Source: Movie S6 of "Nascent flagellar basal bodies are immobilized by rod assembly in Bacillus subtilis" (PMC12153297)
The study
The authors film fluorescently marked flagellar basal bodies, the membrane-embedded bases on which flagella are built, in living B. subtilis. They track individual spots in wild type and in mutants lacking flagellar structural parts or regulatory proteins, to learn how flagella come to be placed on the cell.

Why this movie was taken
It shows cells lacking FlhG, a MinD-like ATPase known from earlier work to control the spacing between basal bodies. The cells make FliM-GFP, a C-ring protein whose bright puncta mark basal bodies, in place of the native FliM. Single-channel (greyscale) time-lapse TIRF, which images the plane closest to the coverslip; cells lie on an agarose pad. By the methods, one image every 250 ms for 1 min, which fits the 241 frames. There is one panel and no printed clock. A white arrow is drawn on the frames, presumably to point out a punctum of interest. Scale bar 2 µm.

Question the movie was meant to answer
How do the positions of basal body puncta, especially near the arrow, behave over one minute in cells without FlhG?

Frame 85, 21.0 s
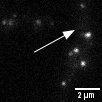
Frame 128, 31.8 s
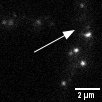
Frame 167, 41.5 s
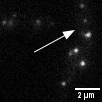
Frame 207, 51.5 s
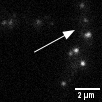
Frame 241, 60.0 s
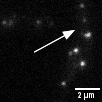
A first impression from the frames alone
A mobile FliM-bearing body is captured abruptly in a cell lacking FlhG and stays fixed. The frames and kymograph show an intermittent, wandering track turning into a flat, continuous band at about 41.3-41.5 s. The band then lasts without a gap to 60 s. There is no gradual slowing: one of the larger steps (about 0.13 µm) ends in the final site, and mobility then falls at least about a hundredfold. Basal bodies carry a rod that crosses the peptidoglycan, so inference suggests a single-step anchoring event such as rod entry into a wall gap. FliM-GFP does not report the rod, so binding to another fixed structure is possible. The event shows that FlhG is not strictly needed for arrest.

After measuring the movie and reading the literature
A roaming flagellar base stops within one frame
In one bacterium lacking the spacing protein FlhG, a single drifting flagellar base stopped abruptly and stayed at its new spot for the last 18.5 seconds of the movie, still jiggling by about 20 nanometres; what stopped it was not tested.

The tests that would settle the cause are missing: no rod is labelled, the movie ends 18.5 s after the stop, and the rodless movies are too crowded and bleached to say whether such stops occur without a rod. What follows is one body in one cell.

Flagellar basal bodies of B. subtilis are mostly still, but young ones can drift in the membrane. In movie S6, in a cell lacking FlhG, a dim punctum roams over about half a micrometre with D near 0.006 µm2/s, makes a last step of about 160 nm, and is confined from frame 167 (41.5 s) to the end. The best change-point is that frame. Tracking is continuous through the stop, no frames are duplicated, and the stage jumps fall at other times. I can exclude D above about 1e-4 afterwards, a fall of at least 60-fold; the first reader's hundredfold is not guaranteed. The earlier gap of about 8 s means identity before it is inferred.

The body is not rigidly fixed. It keeps about 20 nm of fast motion per axis, confirmed by two independent halves of its pixels, while seven static spots in the movie show at most 9 nm. Against reading much into this, a static S5 punctum reached 14 nm, and the body that stopped in S5 shows no clear excess.

Elsewhere, a clear stop repeats in 1 of 4 movies analysed: S5, where a punctum holds from about 15 to 60 s. It settles over several seconds, so only 1 of 2 stops is abrupt. S5 also has a punctum that is still for about 22 s and then moves. An 18.5 s hold therefore does not prove permanence, which partly meets the first reader's own refutation test. Wild-type S1 has candidate stops beside a cluster that tracking cannot resolve, and a rodless S4 track that seems to stop was not verified.

The source paper argues that early rod assembly immobilises basal bodies (Figs 1 and 3) and draws that capture in Fig 5. Yet about 80% of rodless bodies are stationary and the authors list rod-independent traps. Rod engagement is thus a modest favourite, about 45%, not a finding. Arrest without FlhG is shown for this body but unsurprising. Searches found no other paper reporting such a transition. This is a clean single example of a known idea.

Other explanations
1. Rod-independent trapping (membrane patch, FliF contact, lipid corral), about 38%. For: most rodless bodies are still and the authors list these options; residual confined motion; unverified S4 track. Against: no direct sign of any of them here.
2. Within the rod explanation, reversible probing versus final locking cannot be separated: 18.5 s is shorter than the about 22 s still period that ended in movement in S5. No release is seen here.
3. Docking on another fixed structure without FliM, about 10%. For: FliM-GFP cannot exclude it. Against: no punctum was detected at the site before.
4. Another particle appearing, or drift, focus or splicing, about 5%. Against: frame-by-frame continuity from 155, no duplicate frame or stage jump at the stop.
5. Light-induced slowing, about 2%. For: the paper saw mobility fall under intense excitation. Against: the change is abrupt.

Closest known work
Nearest: PMC12153297 (source, opened). Same: diffusion and capture of FliM-marked basal bodies, from mutants and induction time courses. Left as new: one time-resolved stop in an flhG cell, with its speed and looseness.
PMC4627819 (opened): B. subtilis YFP-FliG largely static, under 20% of FliM-CFP foci moving over seconds; BacE, a different protein, arrests for a few hundred ms. No basal body stop in the passages read.
PMC12327844 (opened): FlhG with GpsB confines flagella; no tracking of stops in the passages read.
PMC13584718 (opened): Salmonella FlgJ paper adopting the source's pore-search model; no stop measured in the passages read.

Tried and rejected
Rejected: drift, stage jumps or duplicate frames as the cause of the stop; FliM recruitment as the needed cause of brightening, since it was as bright while mobile; shot noise as cause of the residual jitter.
Not supported: abruptness in S5's stop, which settles over seconds; looseness of S5's stopped body.
Inconclusive: rodless control; wild-type S1 near its cluster. One split-pixel value in S6 (spot 70_53) was a fitting failure and was redone with a smaller window in a check. Two montages in checks were badly scaled and not used for S3/S4.
Not runnable here: rod co-label, longer movies, many bodies per strain.

